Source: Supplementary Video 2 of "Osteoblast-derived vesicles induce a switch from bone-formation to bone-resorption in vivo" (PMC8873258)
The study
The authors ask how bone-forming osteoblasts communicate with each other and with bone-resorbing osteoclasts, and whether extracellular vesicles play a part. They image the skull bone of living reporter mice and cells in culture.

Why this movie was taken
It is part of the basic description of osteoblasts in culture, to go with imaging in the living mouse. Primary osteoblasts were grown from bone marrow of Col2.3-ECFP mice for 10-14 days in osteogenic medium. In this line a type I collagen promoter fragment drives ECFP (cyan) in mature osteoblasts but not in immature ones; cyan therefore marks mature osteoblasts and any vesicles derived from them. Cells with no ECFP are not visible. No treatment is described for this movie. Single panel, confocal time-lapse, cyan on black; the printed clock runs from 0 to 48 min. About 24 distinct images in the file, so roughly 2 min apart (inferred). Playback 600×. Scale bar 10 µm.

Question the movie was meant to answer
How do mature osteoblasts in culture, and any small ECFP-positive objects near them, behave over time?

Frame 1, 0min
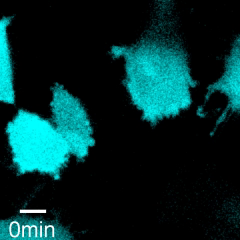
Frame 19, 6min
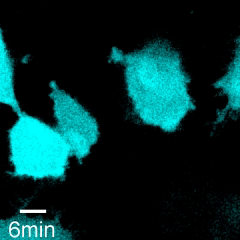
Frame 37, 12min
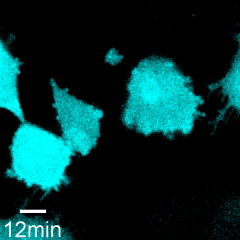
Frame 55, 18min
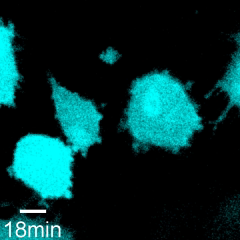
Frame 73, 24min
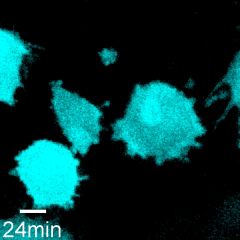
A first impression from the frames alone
Untreated, living mature osteoblasts leave micrometre-scale cytoplasmic fragments by retraction and severance, repeatedly within 48 min. Frames show three ECFP-positive bodies appearing where a parent's own attached knob had been: about 6-7 µm at 12 min, about 3 µm at 21 min, and about 3 µm standing apart at 27 min, free by about 39-42 min. In each case the body hardly moves while the flank withdraws, and the parent stays bright, spread and motile. Established: motile cells can leave retraction-fibre remnants and migrasomes, and blebbing or dying cells shed large bodies. Inference: adhesion-anchored tearing is a basal source of large osteoblast-derived bodies, distinct from exosome secretion or apoptosis. Three traced events among a handful of cells suggest it may be common, but the sample is too small for a rate.

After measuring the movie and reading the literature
Retracting bone-forming cells leave large fragments behind
In one movie, two cultured bone-forming cells left three pieces of themselves, about 3 to 7 micrometres wide, almost in place as their edges pulled back; one is the paper's own example of a released "small vesicle", though it is too large for the paper's definition and hardly moves.

No test of cause was possible: the movie has no adhesion, membrane or death label and no z-stack. No fully traced event repeats in four other movies (0 of 4). The claim is therefore limited to three bodies from two of about seven visible cells in one field.

Within that limit the observation is real. Body A, about 6-7 µm, begins as a knob, shows a neck at 9 min and is free at 12 min. Body B, about 3 µm, is a flank bump at 15 and 18 min and free at 21 min; its break is not seen. Body C, about 2.5-3.5 µm, hangs on a thin tether from 27 to 36 min and is free at 39 min. Afterwards each wanders 0.6-0.7 µm RMS while parent edges withdraw about 9-15 µm. Stillness is not perfect: A shifts about 3 µm around release and C 1.6 µm while tethered, and sub-micrometre drift is possible.

Tearing during retraction is the best reading. That adhesion holds the bodies is inference. A and C hold their ECFP; B fluctuates. The central parent keeps brightness and area to 33 min; the brighter parent was not measured. Death and hidden tethers are unlikely, not excluded. "Basal" and "common" are unsupported.

The source paper partly contains this. The movie is described as small-vesicle release, and Fig. 1i uses body B. B is about 3 µm, against the paper's limit of 1 µm, and moves only about 0.6 µm between the matched times while the drawn arrow suggests travel. The first arrowhead marks an apex bump about 10 µm from the bump at B's place. That match was made by eye. This questions one imaging example, not the paper's isolated vesicles or their effects. The image pages of the supplement, including Fig. S1, were not viewed.

The nearest known work is on blebbisomes, left behind in single retraction events, also by normal fibroblasts, and found in mouse bone marrow. Migrasomes are smaller, stationary and integrin-held. B and C fit migrasome-sized remnants. A alone keeps reshaping (overlap 0.69-0.82 against 0.97-0.98 in a simple noise model) and may be blebbisome-like.

What remains new is the traced sequence in osteoblasts and the rereading of Fig. 1i: a new case of a known kind. Z-stacks with membrane, TSPAN4, integrin, mitochondrial and death labels, plus myosin II inhibition, would decide it.

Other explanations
1. Secreted vesicle that travels away, as Fig. 1i draws: about 5%. For: body and cell separate. Against: mainly the cell edge moves, and size is about 3 µm.
2. Dying-cell fragmentation: about 7%. For: large bodies, no death reporter. Against: central parent bright and not shrinking to 33 min; both parents look spread and motile in the frames to 48 min, by eye only.
3. Hidden tether or lamella, out of plane or below the black clip: about 15-20% for A or B. For: A keeps changing shape; clipped display; one line sampled per body. Against: zero signal on those lines; C's thin link was detectable until it vanished.
4. Separate cell, debris or neighbour's filopodium that touched: about 7% for A, 12% for B. For: no neck for B; neighbour's filopodia reach nearby flank at 15 min. Against: bump at B's place at 15 and 18 min.
5. Drift, bleaching or splice artefact: under 2% for the separation itself. Drift of under 1 µm may affect position values.

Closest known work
Nearest: PMC11906356 (opened by passages), blebbisomes. Same: large body released in a single retraction event and left behind as the cell moves; normal fibroblasts included; blebbisomes present in mouse bone marrow; continued shape change like A. Differs: osteoblasts not named in passages read; here no blebbing resolved, no organelles or migration shown; B and C are smaller.
PMC5674152 (opened by passages), migrasomes: adhere where formed, integrin-enriched, largely stationary, lack focal-adhesion markers. Same: immobile remnants after fibres break. Differs: tumour and kidney cell lines with TSPAN4 marker; swelling on a fibre not seen here. It weakens paxillin as the decisive test.
PMC12540046 (opened): commentary on blebbisomes.
PMC8873258 (source, passages): same movie, read as small-vesicle release.
PMC7617726, PMC11187097, PMC11473597, PMC8448080: search openings only.
Left as new: the traced sequence in living Col2.3-ECFP osteoblasts, and that the paper's in vitro release example fits it. No osteoblast report was found in 8 searches of abstracts, which is not proof of absence.

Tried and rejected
Drift: step correlations among the three bodies are weak or mixed (-0.50 to 0.41), but a shared wander up to about 0.9 µm is possible, so drift is rejected as the cause of separation, not as a position error. Bleaching or leakage: A and C hold ECFP; B is too variable to say. A's reshaping as pixel noise: rejected under a simple noise model that ignores focus change and used no re-alignment. B arising from the arrowed apex bump: apex site is dark from 21 min while B's site is lit, but B's site is also lit by the parent's edge and varies from 37 to 128 before release, so this is not a clean trace; a 10 µm jump within 3 min is unlikely, not excluded. First search windows for B and C were misplaced and redone. Pre-separation ray edges include the body and were not used.

